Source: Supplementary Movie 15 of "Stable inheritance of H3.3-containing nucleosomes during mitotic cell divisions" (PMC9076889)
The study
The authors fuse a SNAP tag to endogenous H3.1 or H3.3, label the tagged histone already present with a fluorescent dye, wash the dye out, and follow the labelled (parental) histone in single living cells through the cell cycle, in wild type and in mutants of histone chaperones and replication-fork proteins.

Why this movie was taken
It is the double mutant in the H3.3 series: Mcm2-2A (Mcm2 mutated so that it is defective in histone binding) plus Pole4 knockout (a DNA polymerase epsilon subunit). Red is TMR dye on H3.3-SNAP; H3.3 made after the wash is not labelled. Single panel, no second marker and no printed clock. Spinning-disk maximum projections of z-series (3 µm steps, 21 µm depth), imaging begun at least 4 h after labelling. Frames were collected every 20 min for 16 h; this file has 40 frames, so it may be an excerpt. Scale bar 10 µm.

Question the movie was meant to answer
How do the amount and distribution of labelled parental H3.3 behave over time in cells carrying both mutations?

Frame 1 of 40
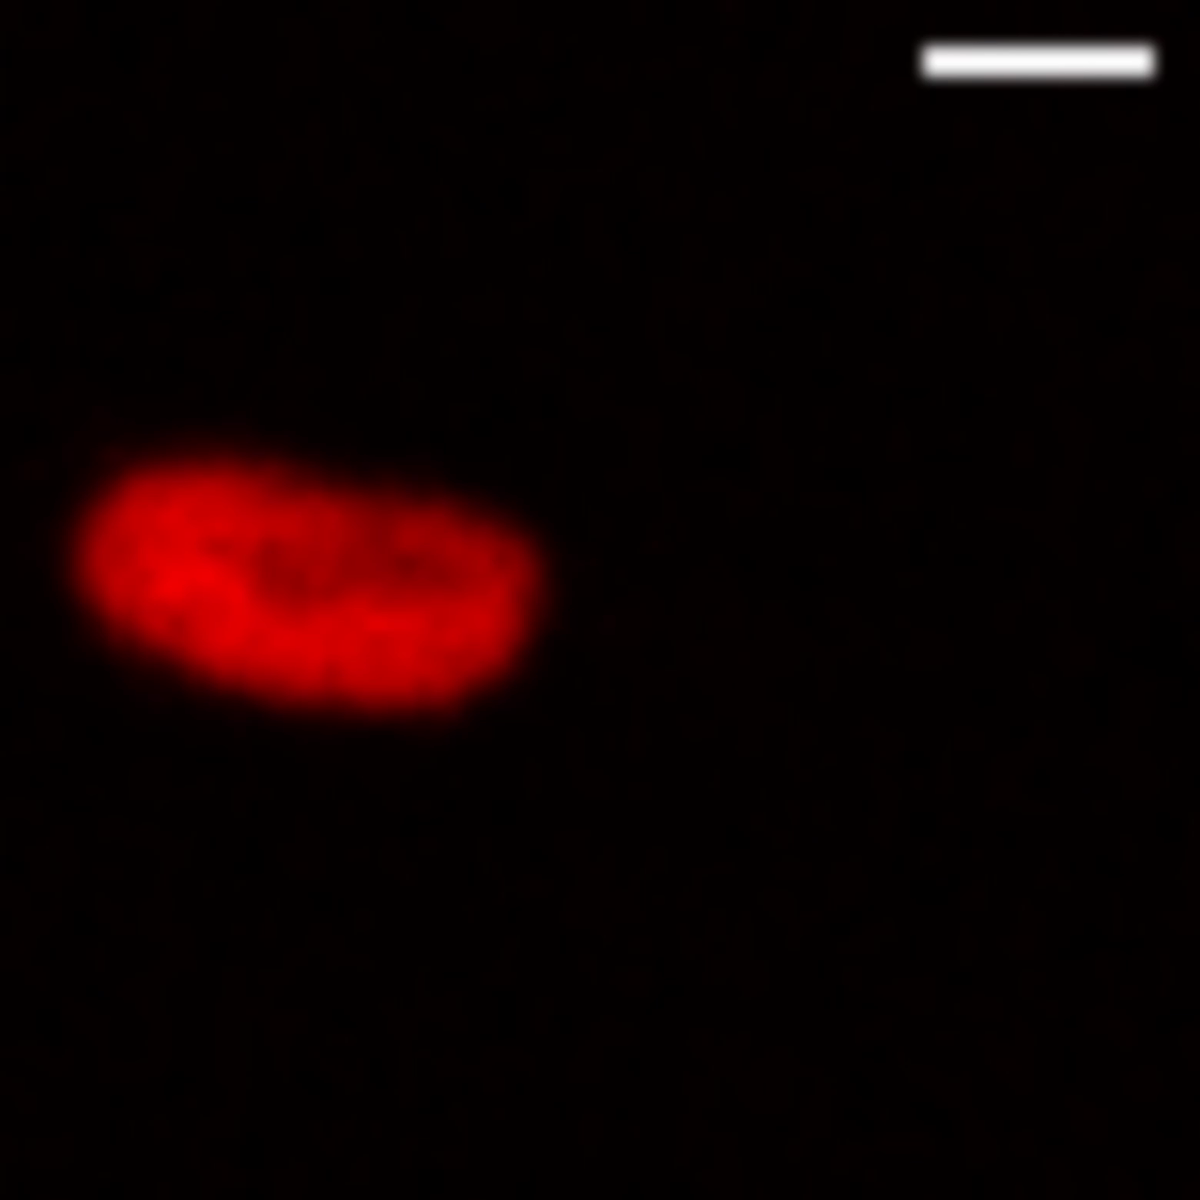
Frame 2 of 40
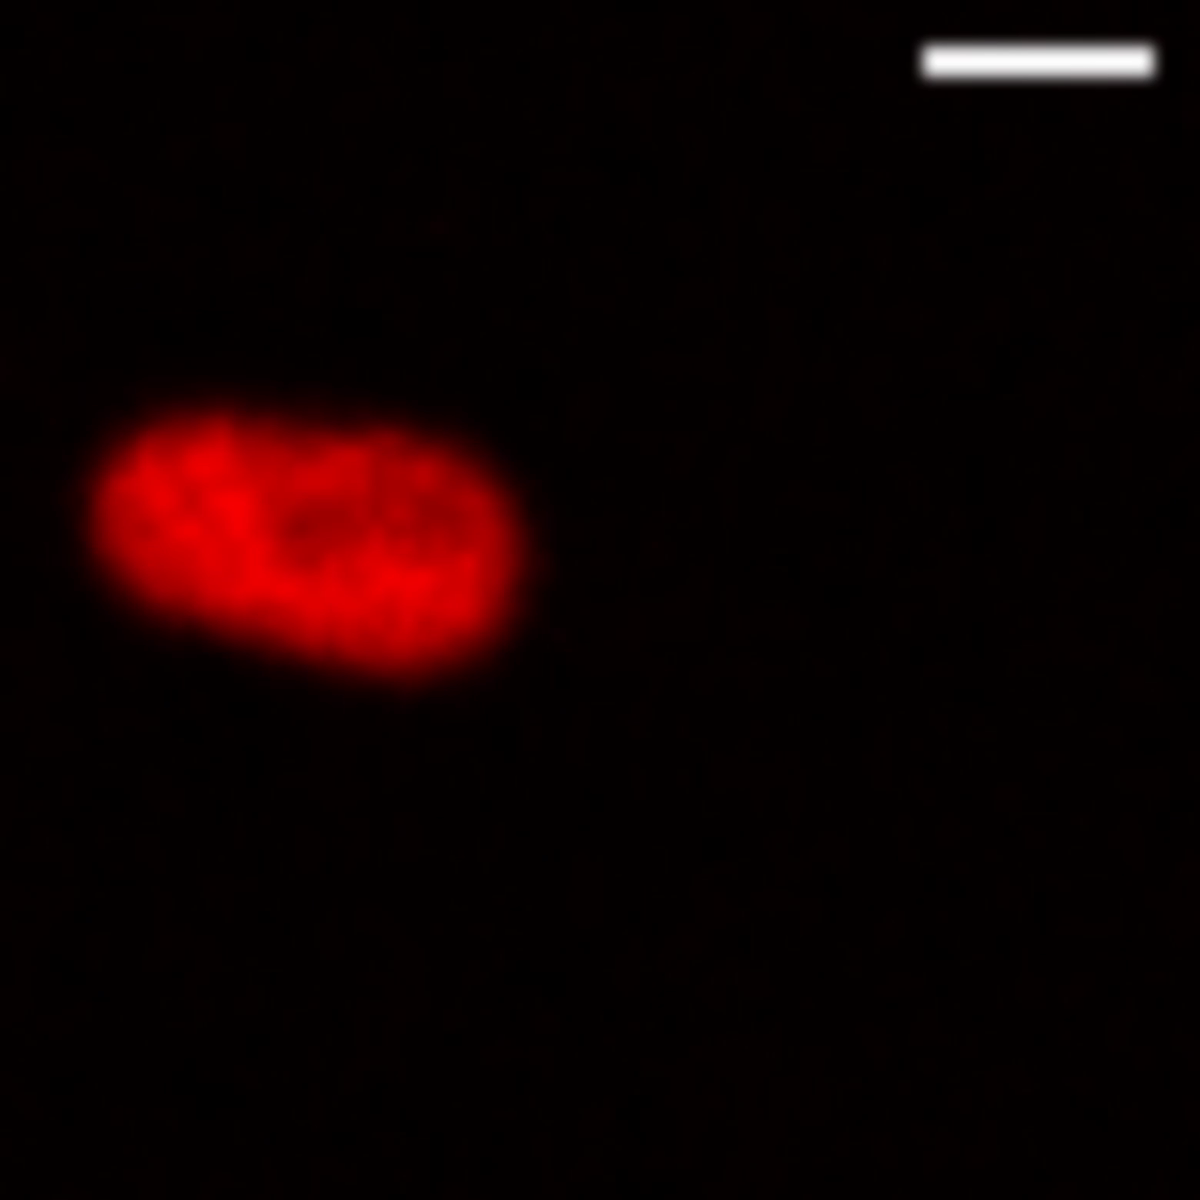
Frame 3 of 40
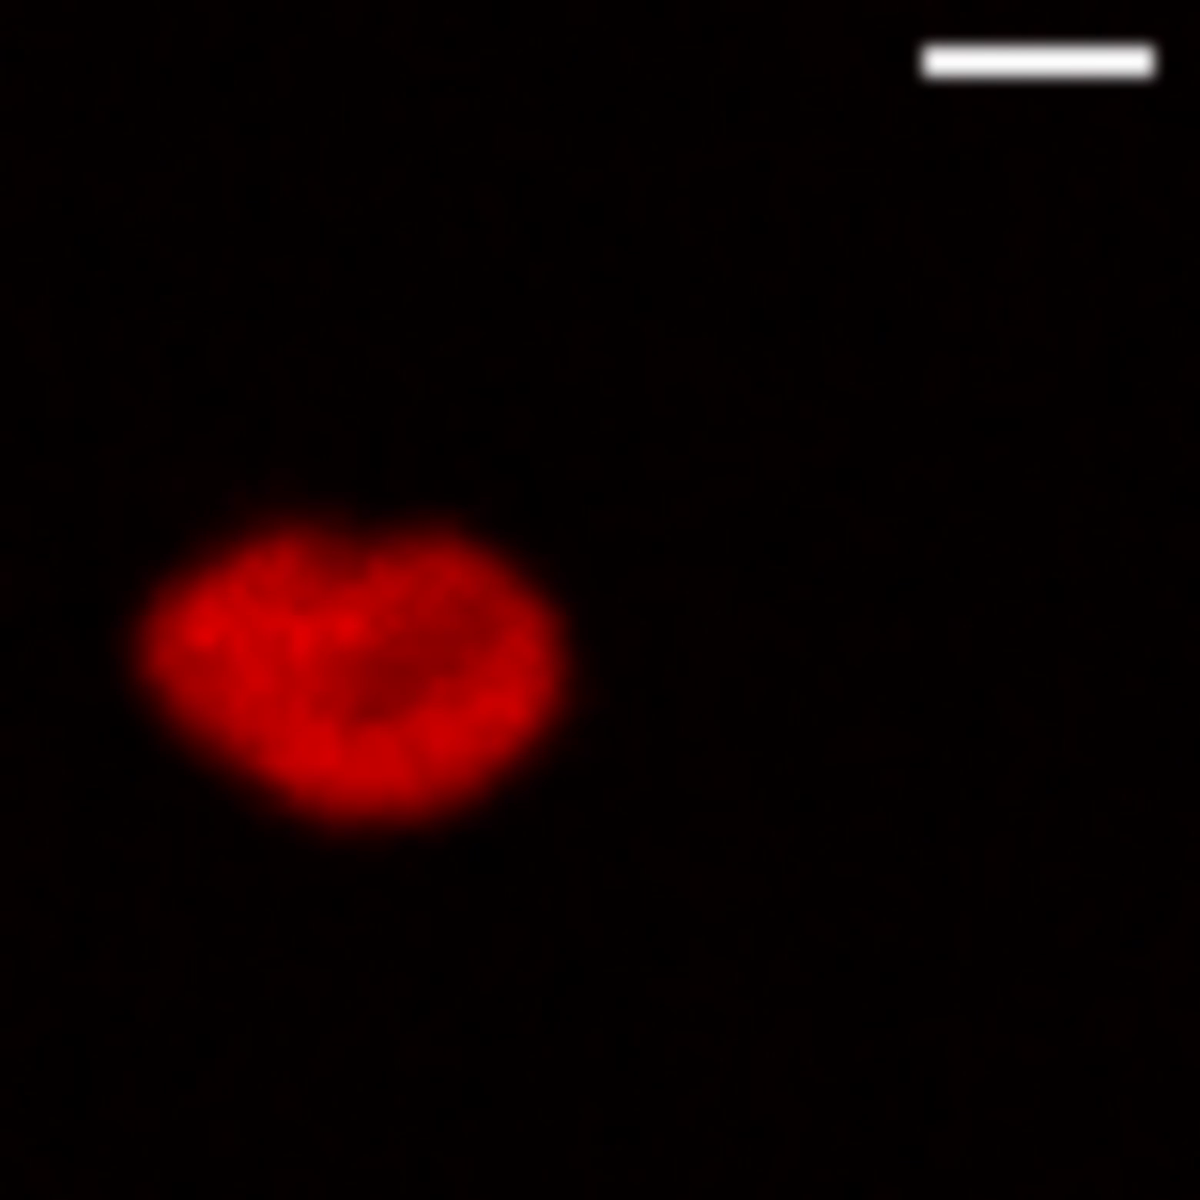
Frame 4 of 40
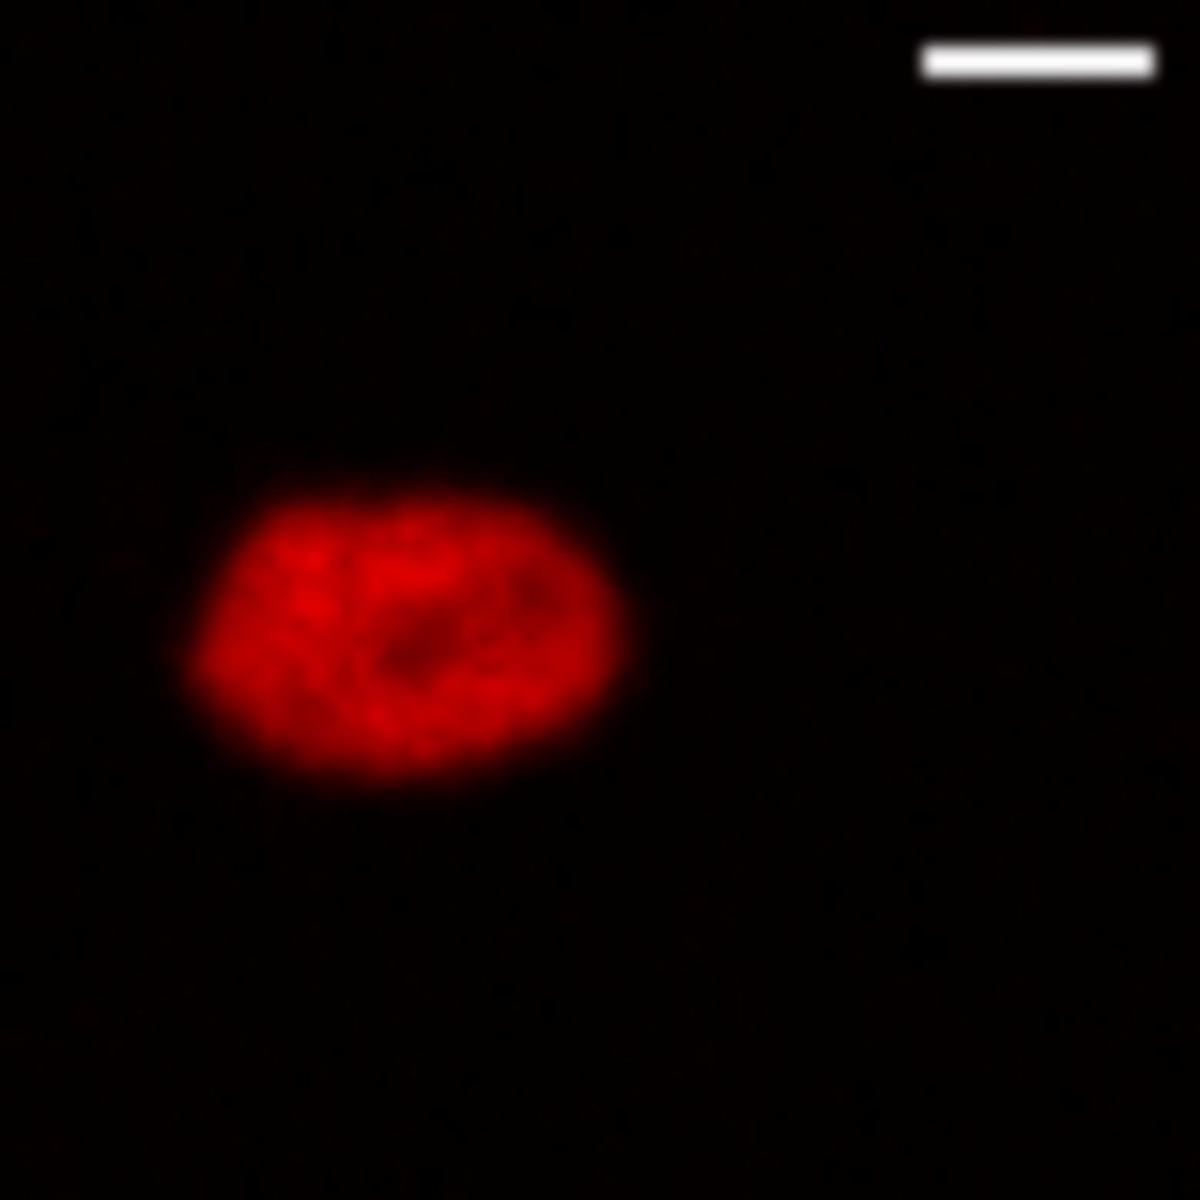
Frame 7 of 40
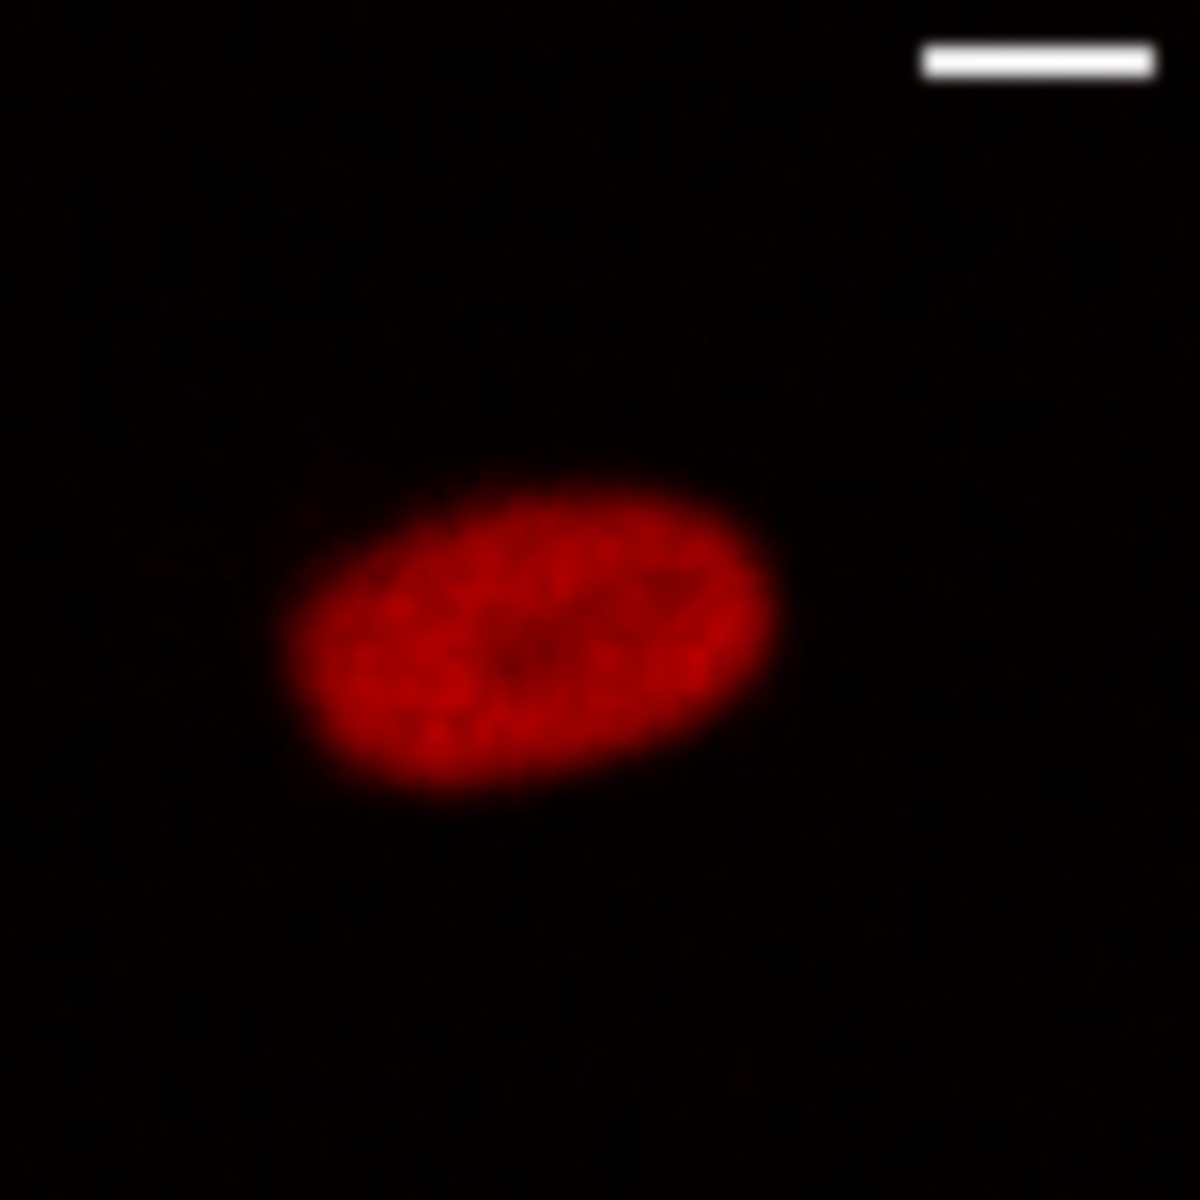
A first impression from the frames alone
A fall of more than half in H3.3 brightness is nearly matched by the rise in nuclear area. Seen: mean label falls to about 43% of its start by frame 35 while projected area rises about 2.2-fold, so brightness times area falls only about 8–12%. Inference: mean intensity alone would score this double-mutant cell as losing over half its parental H3.3, whereas an area-weighted score gives near-complete retention. The mutant conclusion therefore depends on how the signal is normalised, especially if mutants differ in nuclear size or spreading. Bleaching is uncorrected, and a maximum projection is not a true total.

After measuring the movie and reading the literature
Labelled histone dims as the nucleus spreads
As this cell's nucleus doubles in projected area, its pre-labelled histone looks less than half as bright although about nine-tenths of the summed signal remains; the one wild-type cell measured does the same more weakly, and the paper already scores the summed signal rather than average brightness.

What cannot be tested comes first: true total label, nuclear height, bleaching, display linearity and genotype differences in nuclear size are not measurable from these six one-cell projections.

In this one Mcm2-2A + Pole4 KO cell, pre-labelled H3.3 does dim by more than half before division. Background-subtracted mean brightness falls to 0.44 while projected area rises 2.06-fold; their product falls to 0.91, or 0.89 with a wide mask. Threshold choice changes little (0.90-0.93). The reader's numbers hold.

Most of the fall is probably dilution. Old label is not replaced while the nucleus enlarges. In 6 of 6 cells brightness and area move oppositely (log-log slopes -0.93 to -1.29), including the one wild-type H3.3 cell (0.67, 1.38, product 0.93) and an H3.1 cell. Only the main cell falls below half, and in the Mcm2-2A cell area offsets little (0.70, 1.16, product 0.81). Dilution is therefore not peculiar to this genotype, but no genotype comparison is possible.

The product is not a clean total. It rises 8% by frame 11, which washed-out label cannot do, and dips to 0.74 at metaphase before returning to about 0.9. After detrending it follows area in 5 of 6 cells (r=0.42-0.90) but not in Movie 14 (r=0.14). I added an equal-area test, and it went against simple conservation: between frames of matched area the product falls in 13 of 13 pairs here (median 3.1% per hour), and in most pairs of every other cell, wild type included (34 of 36, 1.4% per hour). Pairs overlap and equal area does not mean equal height, so this limits the 9% figure rather than replacing it. A masked loss of up to about 30% is not excluded, and its cause, bleaching or histone loss, is untested.

The claim that the mutant conclusion turns on normalisation is not supported. The authors score integrated signal over the whole nucleus against the same mother. At their time points I get 0.92, within the scatter of their 65 cells around about 0.94-0.95 (by eye). They report a slight loss, repeated with geminin staging. Mean brightness would mislead, but was not used. The caution about maximum projections is fair: the wild-type late-G2 score ranges from 0.99 to 0.85 over five frames, though random wobble would average out across 60-80 cells.

H3.3 dilution through S phase is already described in HeLa (PMC6085313). The pattern is real, expected and already handled by the paper's scoring; what remains is a modest measurement caveat.

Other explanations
(1) Photobleaching as the main cause of the mean fall: about 5%. The product loses only about 9% and WT drifts 0.7% per hour; but bleaching may explain much of the residual and was not measured. (2) A real loss of over half the H3.3: about 2%. Even dividing by the fitted area power (A^0.36) leaves 0.70. (3) A moderate loss, up to about 30%, masked by flattening in the maximum projection: about 15%, compatible with the main explanation. For: product tracks area after detrending (r=0.75 main, 0.90 WT, 0.78 Pole4, 0.68 Mcm2-2A, 0.42 H3.1; only 0.14, p=0.4, in Movie 14), and equal-area pairs fall. Against: area and time are collinear; the same correction gives 0.83 in WT and 0.77-0.80 in the others, so it would imply loss in WT too; isotropic growth would bias the product the other way. (4) Gamma or per-frame rescaling: gamma changes the product; steady background and a smooth trend argue against per-frame rescaling; about 5%. (5) Defocus: texture and edges stay visible and threshold hardly matters; unlikely.

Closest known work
Nearest: PMC9076889 (source; opened): same cells, near-complete integrated retention in WT and a few percent loss in mutants. Left over: only that mean and area move oppositely, and that the projected sum wobbles with shape. PMC6085313 (opened, passages): H3.3 conglomerate density falls through S phase, read as dilution; parental SNAP label falls faster than division alone. Differs: HeLa, fixed cells, STORM or epifluorescence, no single-cell area trace. PMC6123973 (opened, passages): integrated nuclear fluorescence is used for DNA content in live cells; concerns a DNA dye. PMC5374399 (opened, passages): reports sum, mean and volume of nuclear fluorescence separately in fly embryos; different question. Nothing biologically new remains.

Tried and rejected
Bleaching or threshold as the main cause of the mean fall: product loses about 9% and is stable across thresholds. Saturation, duplicates, edge clipping: none in interphase. Mutant-specific dilution: also in the one WT cell. Ranking genotypes from six cells: not done. Equal-area pairs: run, and came out against simple conservation in 6 of 6 cells; kept as a limit, not as a loss estimate, because pairs overlap and equal area is not equal height. Area-power correction (0.70): not accepted as retention, since the exponent comes from a fit with collinear area and time.

